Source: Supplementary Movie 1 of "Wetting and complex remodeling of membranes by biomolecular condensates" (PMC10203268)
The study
The authors mix giant unilamellar vesicles (GUVs, cell-sized lipid bubbles) with liquid-like condensates of glycinin, a soybean storage protein that phase separates in salt solution. They vary salt and lipid composition and test how condensates and membranes interact. There are no cells; everything is reconstituted in vitro.

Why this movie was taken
It is part of the basic description of how a vesicle-condensate pair behaves over time after mixing. The membrane is DOPC, a neutral lipid, labelled with the fluorescent lipid ATTO 647N-DOPE (magenta). The condensate contains some FITC-labelled glycinin (cyan). The salt concentration is 100 mM NaCl. This is a single-panel confocal view, 32.6 × 25.9 µm, with a 10 µm scale bar. The printed clock is hours:minutes, from 00:00 to 00:41, with 42 frames (about one per minute). Zero is the initial contact. The other magenta objects at the edges are not identified in the paper.

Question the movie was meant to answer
Do the shapes of the condensate and vesicle, and the angles where they meet, change after contact, and if so, how and over what time?

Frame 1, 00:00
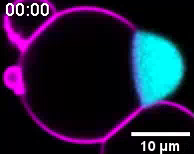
This is a two-part physical system: a closed DOPC bilayer, reported by ATTO 647N-DOPE, meeting a liquid-like droplet of glycinin, reported by its FITC-labelled fraction. The bilayer bends easily but resists stretching, so the vesicle can deform only as far as its spare area and enclosed volume allow. The droplet's surface tension favours rounding, while glycinin–membrane adhesion favours spreading. In wetting systems like this, the balance of those tensions with membrane tension sets the angles at the contact line, where droplet, membrane and outside solution meet. The movie asks whether that balance settles or keeps shifting after contact.

At the clock's zero the pair is already in partial wetting. Glycinin caps about 13 µm of the vesicle's membrane without engulfing it, and keeps a rounded free surface. The vesicle is not round in section, about 19–20 µm across toward the droplet and 21–22 µm the other way: the membrane under the droplet is flattened and bows slightly into the vesicle, with kinks at the contact line, so capillary forces are probably already deforming it. The sharp droplet edge and dark lumen show no detectable glycinin crossing the bilayer.

One end of the droplet also touches a neighbouring membrane, probably another vesicle, which shares a straight border with the main one. These neighbours may constrain its shape, so one frame cannot establish equilibrium.

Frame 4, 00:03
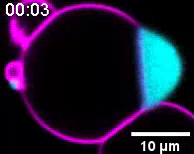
The glycinin droplet is still spreading on the DOPC vesicle, so the pair had not reached mechanical balance at the clock's zero. It thins steadily from the first minute, by about 0.4 µm each minute (8 to 6.6 µm), while its contact with the membrane lengthens only slightly, from about 13 to nearly 14 µm, mainly at the end away from the neighbouring vesicle. At that free end the angle inside the droplet narrows from roughly 80° to 60°, with the largest step between 00:01 and 00:02. Glycinin condensates at this salt are very viscous, around 10³ Pa·s (PMC10539446), so relaxation over minutes is plausible.

The membrane beneath the droplet loses most of its inward bow and becomes almost straight. Probably adhesion is drawing the contact line outward, and as the cap flattens, the droplet's capillary pressure on the vesicle falls. The vesicle's section also grows by about 5%, so rotation or drift through the single confocal plane could contribute, and the touching neighbour may hold back the other end.

A small patch of glycinin also appears on the little vesicle opposite, at one place at 00:02 and another at 00:03; whether it is one mobile droplet or two is unclear. The main lumen stays dark.

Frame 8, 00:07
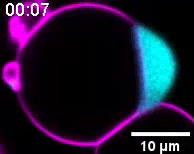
Glycinin keeps wetting the DOPC membrane, more gradually than in the first minutes, so the contact angles have not settled. The contact grows from about 14 to nearly 15 µm while the droplet thins from about 7 to 6 µm. The membrane beneath it passes from almost straight to bowing slightly toward the droplet. That reversal suggests the pressure balance across this membrane now favours the vesicle interior, probably because the flatter cap has less capillary pressure. The apparent loss of droplet area could partly reflect spreading or drift out of the confocal plane.

Glycinin also covers more of the neighbouring vesicle, from about 3 to 4 µm, filling the wedge between the two membranes. The neighbour is therefore not simply holding that end back, as I suggested earlier; it offers a second surface to wet, so this end is not a simple two-body contact.

The glycinin patch on the little vesicle stays put but fades by 00:07, perhaps by leaving focus.

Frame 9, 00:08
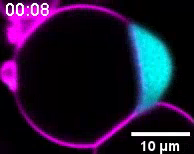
The pair mostly shifts as a unit over this minute. The main vesicle moves about half a micrometre away from the droplet side, carrying the adhering little vesicle with it. The glycinin's free end moves almost 1 µm the same way, while its end in the wedge hardly moves, so the contact tilts as if pivoting there. Glycinin bridging the wedge may help anchor that end, though the vesicles' own shared border could do the same.

Wetting itself advances little: the contact is about 15 µm or slightly more, and both the droplet's thickness (nearly 6 µm) and its contact with the neighbour (about 4 µm) are essentially unchanged. The membrane under the droplet still bows toward it, perhaps slightly more, which fits a pressure balance favouring the vesicle interior. Small angle changes here cannot be separated from rotation.

Lipid-rich material crowds further against the opposite side and may be pushing the vesicle, or simply entering the confocal plane.

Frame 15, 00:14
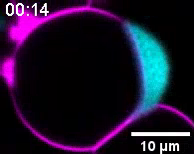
Glycinin keeps wetting the DOPC membrane, so the pair is still not at equilibrium. From 00:08 its contact lengthens from about 16 to 18 µm along the curve, and the droplet thins from about 5.5 to 4.5 µm. The membrane beneath it bulges gradually further into the droplet, from roughly 1 to 2 µm. At the free end the angle inside the droplet sharpens from about 50° to 35°, more than the back-and-forth drift of the pair would explain. Probably adhesion still outweighs the droplet's surface tension, and the flattening cap resists the vesicle's internal pressure less.

Glycinin also reaches slightly deeper into the wedge, covering roughly 4.5 µm of the neighbour; it may be prying the two vesicles apart.

A second neighbour now borders the main vesicle. A membrane junction is distinct on its flank from 00:09 and by 00:14 has moved nearly 4 µm toward the droplet's free end, leaving a brighter, doubled border behind it. This neighbour is probably pressing or adhering along more of the vesicle, and could add to the deformation.

The droplet's FITC signal falls slowly, with an extra dip at 00:14. Bleaching or focus could do this, so it is not evidence of protein loss.

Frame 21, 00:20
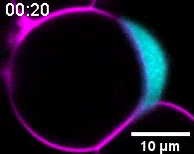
Glycinin's contact with the DOPC membrane has stopped lengthening, although droplet and vesicle are still reshaping. The curved contact stays near 18 µm from 00:14, while the droplet thins from about 4.5 to under 4 µm, the membrane bulges slightly further into it, and the free-end angle narrows a little, to about 30°. The contact line may therefore be nearing its balance before the bodies around it have settled.

Between 00:16 and 00:17 the free end advances nearly 1 µm, but the wedge end retreats by a similar amount and the neighbouring vesicle shifts about 0.7 µm toward the droplet. The contact slides along the vesicle without growing, so the neighbour probably nudged the droplet; this is not new wetting.

The main vesicle's section grows by about 4%, bulging outward on the opposite side as lipid-rich material there fades. Release of a neighbour's push could let it round up, but a change in focal plane could produce both and also thin the droplet's section.

Glycinin's contact with the neighbour does not grow and may shorten slightly, to about 4 µm, which weakens my idea that it pries the vesicles apart. Its FITC signal recovers from the dip within a minute, as a focus change would, but then keeps falling, so gradual bleaching is also likely.

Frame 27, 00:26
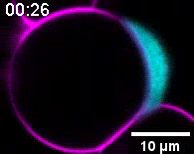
The glycinin–DOPC pair has slowed sharply and may be nearing mechanical balance. Glycinin's curved contact stays near 18 µm and the free-end angle near 30°, both within measuring error. The free end no longer advances; it shifts about half a micrometre toward the droplet side, much as the wedge end does, so most of this is probably drift.

What still changes is the membrane under the droplet: it moves gradually outward while the droplet's outer surface barely moves, thinning the glycinin from just under 4 to about 3.3 µm. Probably the vesicle is still rounding up against a weakly resisting droplet, though glycinin could also spread or shift out of the confocal plane. The lipid-rich material opposite keeps clearing, so a focal change remains possible. The wedge looks unchanged.

From 00:22 to 00:25 a small lipid-rich particle sits at differing places along the far membrane, sometimes micrometres apart. If it is one particle, it is probably diffusing along a fluid bilayer.

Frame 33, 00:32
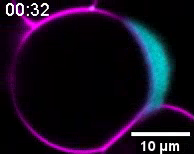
The glycinin–DOPC pair is now close to mechanical balance, supporting the earlier reading that wetting had slowed. Glycinin's curved contact stays near 18 µm and the free-end angle near 30°, without a clear trend. The whole pair drifts about half a micrometre toward the droplet side, accounting for most of the movement. The droplet thins only marginally, from about 3.3 to 3 µm, so any remaining rounding of the vesicle against it is very slow.

In the wedge, glycinin's contact with the neighbour may shorten from about 4.5 to 4 µm as the vesicles' shared border lengthens slightly. Perhaps the vesicles press together and squeeze glycinin out, but blur and focus leave this uncertain; it again argues against glycinin prying them apart.

A small particle repeatedly appears at a membrane junction beyond the free end, and persists from 00:30. Its mixed lipid and glycinin signal suggests a tiny droplet caught between membranes. Another glycinin spot touches the far membrane only at 00:30, probably passing through focus.

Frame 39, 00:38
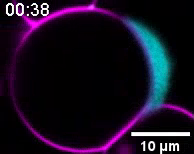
The glycinin-DOPC pair now holds its shape, which strengthens the reading that it is at or very near mechanical balance. Glycinin's curved contact stays near 18 µm, the free-end angle near 30° and the thickness near 3 µm, while the pair drifts by only about a quarter of a micrometre. The droplet therefore remains in partial wetting, with adhesion probably balanced by droplet and membrane tensions. In the wedge, glycinin's reach hardly changes, so the squeezing-out I suggested earlier gains no support.

Away from the droplet, the main vesicle's border with another lipid-rich neighbour straightens and extends by about 1 µm, gradually, ending in a clearer kink. The two membranes may be pressing or adhering further, though a small focal shift could sharpen this border. The droplet's shape does not visibly respond.

The particle at the junction beyond the free end is indistinct at 00:33–00:34 and then returns at the same place, so it probably moves in and out of focus rather than leaving.

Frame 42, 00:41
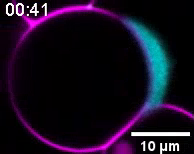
The glycinin–DOPC pair is at or very near mechanical balance in this last interval. Glycinin's curved contact stays near 18 µm, the free-end angle near 30° and the thickness near 3 µm, and its reach into the wedge does not change. The vesicle and the droplet's free end drift back about a third of a micrometre, away from the droplet side, while the wedge end barely moves, so the small shift is not new wetting. The far flank of the vesicle may round out slightly as faint lipid beside it fades, but that membrane is too dim and blurred to be sure.

Over the whole movie, the droplet and membrane reshaped together: glycinin spread, its free-end angle narrowed and the membrane's bow reversed, mostly within about 20 minutes, before settling into partial wetting. Probably adhesion drove this until interfacial and membrane tensions balanced it. Because neighbouring vesicles press on the pair and only one plane is seen, this plateau may not be the equilibrium of an isolated pair.

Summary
The system is a mechanical contest between two soft bodies. The glycinin droplet's surface tension favours compactness and its adhesion to DOPC favours spreading. The bilayer bends easily but can reshape only within its available area and enclosed volume.

At 00:00 glycinin caps about 13 µm of the vesicle, with a rounded free surface and a membrane bowed slightly inward beneath it. By 00:03 that membrane is nearly straight, and by 00:07 it bows toward the droplet. The curved contact lengthens until about 00:15, when it reaches 18 µm, and then stops. Thickness falls from about 8 µm to 4.5 µm by 00:14 and under 4 µm by 00:20. The droplet then thins slowly to about 3 µm by 00:32 and nearly holds its shape, apart from drift, until 00:41.

Probably adhesion drives the spreading until droplet and membrane tensions balance it, leaving partial wetting. Glycinin condensates are very viscous (PMC10539446), which may set the slow pace. Glycinin also touches a neighbouring vesicle throughout, and the vesicle lumen shows no detectable FITC-glycinin.

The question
Yes, in this plane both shapes and angles change. Glycinin turns from a rounded cap into a thin crescent, and the membrane under it reverses its bow (compare 00:00, 00:07 and 00:20). At the free end, the angle inside the droplet narrows from roughly 80° to 60° by 00:03, 35° by 00:14 and 30° by 00:20, while the membrane kink there softens. Most change occurs within 15–20 minutes; 00:32 and 00:41 show a plateau.

The movie answers partly: the time course is clear, but the values are not those of an isolated pair. Neighbours press on it, and one end lies in a wedge. In other glycinin–vesicle work, angles measured off the pair's symmetry axis mislead, and they vary with geometry even when affinity is fixed (PMC11187966), so this narrowing alone does not show that adhesion strengthened.

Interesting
First, the droplet's cross-section falls to roughly half while the vesicle's grows by about a quarter and becomes rounder. The vesicle's outline lengthens by about a tenth, more than a bilayer should stretch, so the plane probably moved nearer the vesicle's equator or the vesicle changed shape out of plane. Glycinin may also have spread out of plane; dissolution is less likely but not excluded. FITC dims steadily, probably partly by bleaching, so it cannot decide. I am confident of the change, not its cause. Time-lapse z-stacks would measure both volumes.

Second, the bound membrane reverses curvature. Probably the flattening droplet exerts less capillary pressure than the vesicle interior, though a neighbour's push could contribute: one neighbour extends its border along the vesicle between 00:09 and 00:14. Confidence is moderate. Isolated pairs, with micropipette-controlled vesicle tension, would test this.

Third, glycinin bridges two vesicles. When the neighbour shifts about 0.7 µm at 00:17, the whole droplet contact slides with it without lengthening, as a capillary glue might allow, but pushing by the neighbour would look the same. The bridge and the joint shift are clear; the glue is a guess. Pulling paired vesicles apart with micropipettes, with and without glycinin, would measure the adhesion.

